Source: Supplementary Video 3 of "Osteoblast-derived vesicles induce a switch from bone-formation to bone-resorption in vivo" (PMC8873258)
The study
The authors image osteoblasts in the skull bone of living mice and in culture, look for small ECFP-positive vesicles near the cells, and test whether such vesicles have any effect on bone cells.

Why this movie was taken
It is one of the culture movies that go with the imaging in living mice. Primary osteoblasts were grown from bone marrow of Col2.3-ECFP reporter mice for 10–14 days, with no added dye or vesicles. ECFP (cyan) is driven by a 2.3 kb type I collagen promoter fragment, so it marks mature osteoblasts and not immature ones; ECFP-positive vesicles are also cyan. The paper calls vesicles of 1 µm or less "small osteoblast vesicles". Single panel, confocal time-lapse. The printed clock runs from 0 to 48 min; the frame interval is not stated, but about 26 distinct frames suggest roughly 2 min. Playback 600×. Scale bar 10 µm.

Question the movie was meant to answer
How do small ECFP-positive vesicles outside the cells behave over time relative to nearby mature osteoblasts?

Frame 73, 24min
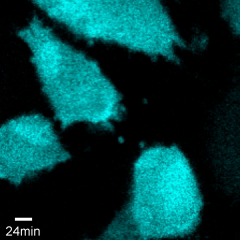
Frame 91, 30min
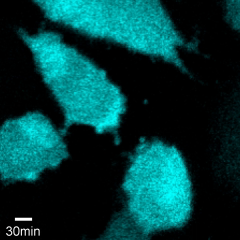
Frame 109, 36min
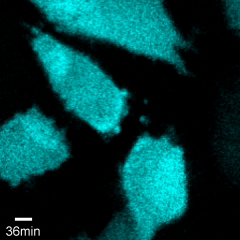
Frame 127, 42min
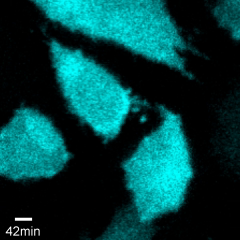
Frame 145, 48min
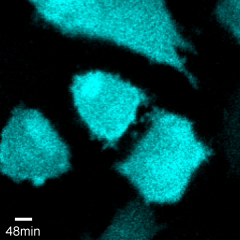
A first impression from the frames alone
An osteoblast protrusion may carry a punctum outward and deposit it at a new fixed site. Seen: the second punctum moves with the lower cell's edge at 27-30 min and sits at the tip of a short protrusion at 33 min. At 36 min the protrusion is gone and a similar punctum with a dim companion lies about 8 µm beyond, where it then stays within about 1 µm through 42 min. Inference: either the cell relocated an existing vesicle, or the protrusion tip was pinched off as a new one. Both would make the osteoblast a distributor or source of vesicles and not only a recipient. Identity across the 3 min gap is not established.

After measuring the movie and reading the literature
Vesicle-like dot reappears ahead of an osteoblast protrusion
In one event, a bright dot on the tip of a bone-forming cell's short protrusion is gone three minutes later and a similar dot with a faint tail sits 8 micrometres further out and stays put, but the frames are too far apart to say whether the cell carried it, shed it, or neither.

The key test cannot be run: the supposed transfer falls between two images 3 min apart. This is one event.

What is seen agrees with the first reader. Small ECFP-positive bodies lie between the osteoblasts and mostly stay put (median step 0.36 µm, 34 linked steps). The lower cell reaches the second body at about 18 min. The body then moves outward with the cell's edge, about 3 µm from 27 to 30 min and 5 µm more by 33 min, when it is a bead on a short stalk. At 36 min the stalk is gone and a similar bead lies 8.0 µm further out, where all 12 earlier images were black. It stays within about 0.7 µm to 42 min and is then caught between two cells.

What is not seen is the cause. For the lower cell: at 27 min it had a faint projection about 13 µm long that was absent in the images before and after, and the new bead resembles the tip in size and brightness. The bead came with a tail-like lobe that fades as the main body brightens, which suggests a torn-off process rounding up. That is inference from gamma-coded intensities, and upper-cell processes lie beside the body when it brightens.

Against it: 2 of 4 bodies newly appearing in the gap did so 9-9.5 µm from any cell with no visible carrier. Of 5 settled bodies that a cell reached, none was followed continuously to a new lasting site; two were displaced, two vanished at a cell edge and one was lost among processes. The upper cell was also close to the new site, 7.6 µm at 33 min, and soon sends processes there. One fixed body's brightness varied nearly threefold, so brightness cannot establish identity.

No carried-and-left body was found in the four other movies, of which only Video 2 is a fair comparison. It has one body appearing away from cells and lasting, with nothing carried before it.

I give 40% to deposition by the lower cell (28% pinched-off fragment, 12% relocated vesicle), 35% to arrival from elsewhere, 18% to the upper cell.

The source paper reports release and uptake; Fig. 1j shows this field only to 12 min, and Fig. S1d,e shows other uptake and release. Shedding from protrusions is known, including from osteoblast microvilli (PMC8448080), and so are tip vesicles in macrophages and filopodia touching and engulfing fixed deposits. Only re-deposition would be new.

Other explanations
(1) Arrival from another plane or by free movement, then sticking, with P2 taken in by the lower cell (about 35%). For: bodies at 12 min (85,145) and 18 min (100,137) appear 9-9.5 µm from any cell; a dim body drifts (113,141) to (109,136) in 9 min; P2's tip is no longer distinct at 36 min; uptake is the paper's reading of this movie. Against: tip loss and arrival in the same interval; two bodies at once. The 18 min body might itself be a displaced P4 (hidden by the upper cell from 12 min) or the drifting dim body; this cannot be told. 
(2) Upper cell deposited it (about 18%). For: its edge was 7.6 µm from the site at 33 min, against 8.0 µm for the lower tip centre and 5.9 µm for the lower outline; it had loops and blebs at 21-27 min and its processes and beads approach the spot at 39-45 min. Against: no retreat from the site seen at 33-36 min. 
(3) End of a protrusion still joined out of plane (about 5%). For: dim tail; black level is clipped, so a thin tether may be hidden. Against: isolated at thresholds 3-22, and fixed while both cells change shape. 
(4) First punctum (P1) jumped there: last at (116,149), 23.6 µm away; about 2%. 
(5) Splicing, drift, bleaching or saturation: excluded.

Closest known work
PMC8873258 (source, opened): same cells; release and uptake reported; this event not shown. 
PMC8448080 (review, opened in passages; nearest for pinch-off): vesicles shed from filopodia, microvilli and retraction fibres in many cells, including osteoblast microvilli (electron microscopy) and bone-marrow stromal cells. Differs: no live deposition by osteoblasts. 
PMC7190671 (opened in passages; nearest for handling fixed deposits): HT1080 cells leave adherent exosome deposits, touch them with filopodia and engulf them, median 6 min. Differs: uptake, not re-deposition; much smaller vesicles. 
PMC10585809 (opened in passages): macrophage filopodial tip vesicles, 500-1500 nm, shed from tips. Same kind as pinch-off; other cell. 
PMC11473597, PMC9926842 (abstracts only): migrasomes on retraction fibres, including marrow stromal cells. 
Left as new, if true: a live osteoblast placing a punctum at a new fixed site. No paper on re-deposition came up in 10 or fewer title/abstract searches.

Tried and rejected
Single-Gaussian fits with sloping background failed beside cell edges; replaced by bounded fits and local maxima. Matching by brightness cannot prove identity (fixed punctum varied nearly threefold). Automatic search for new isolated bodies found the 36 min event and the 33 min Video 2 event but misses puncta touching cells. Videos 4 and 5 rejected as controls. My first idea that contact with a cell process generally frees these bodies was dropped after counting: of 5 contacted, 2 (P1, P2) were clearly displaced, P3 and P4 disappeared at a cell edge, and the top one became lost among processes at 42 min with a small shift. For P1, the lower cell also had a process nearby at 30 min, so which cell moved it is unclear.

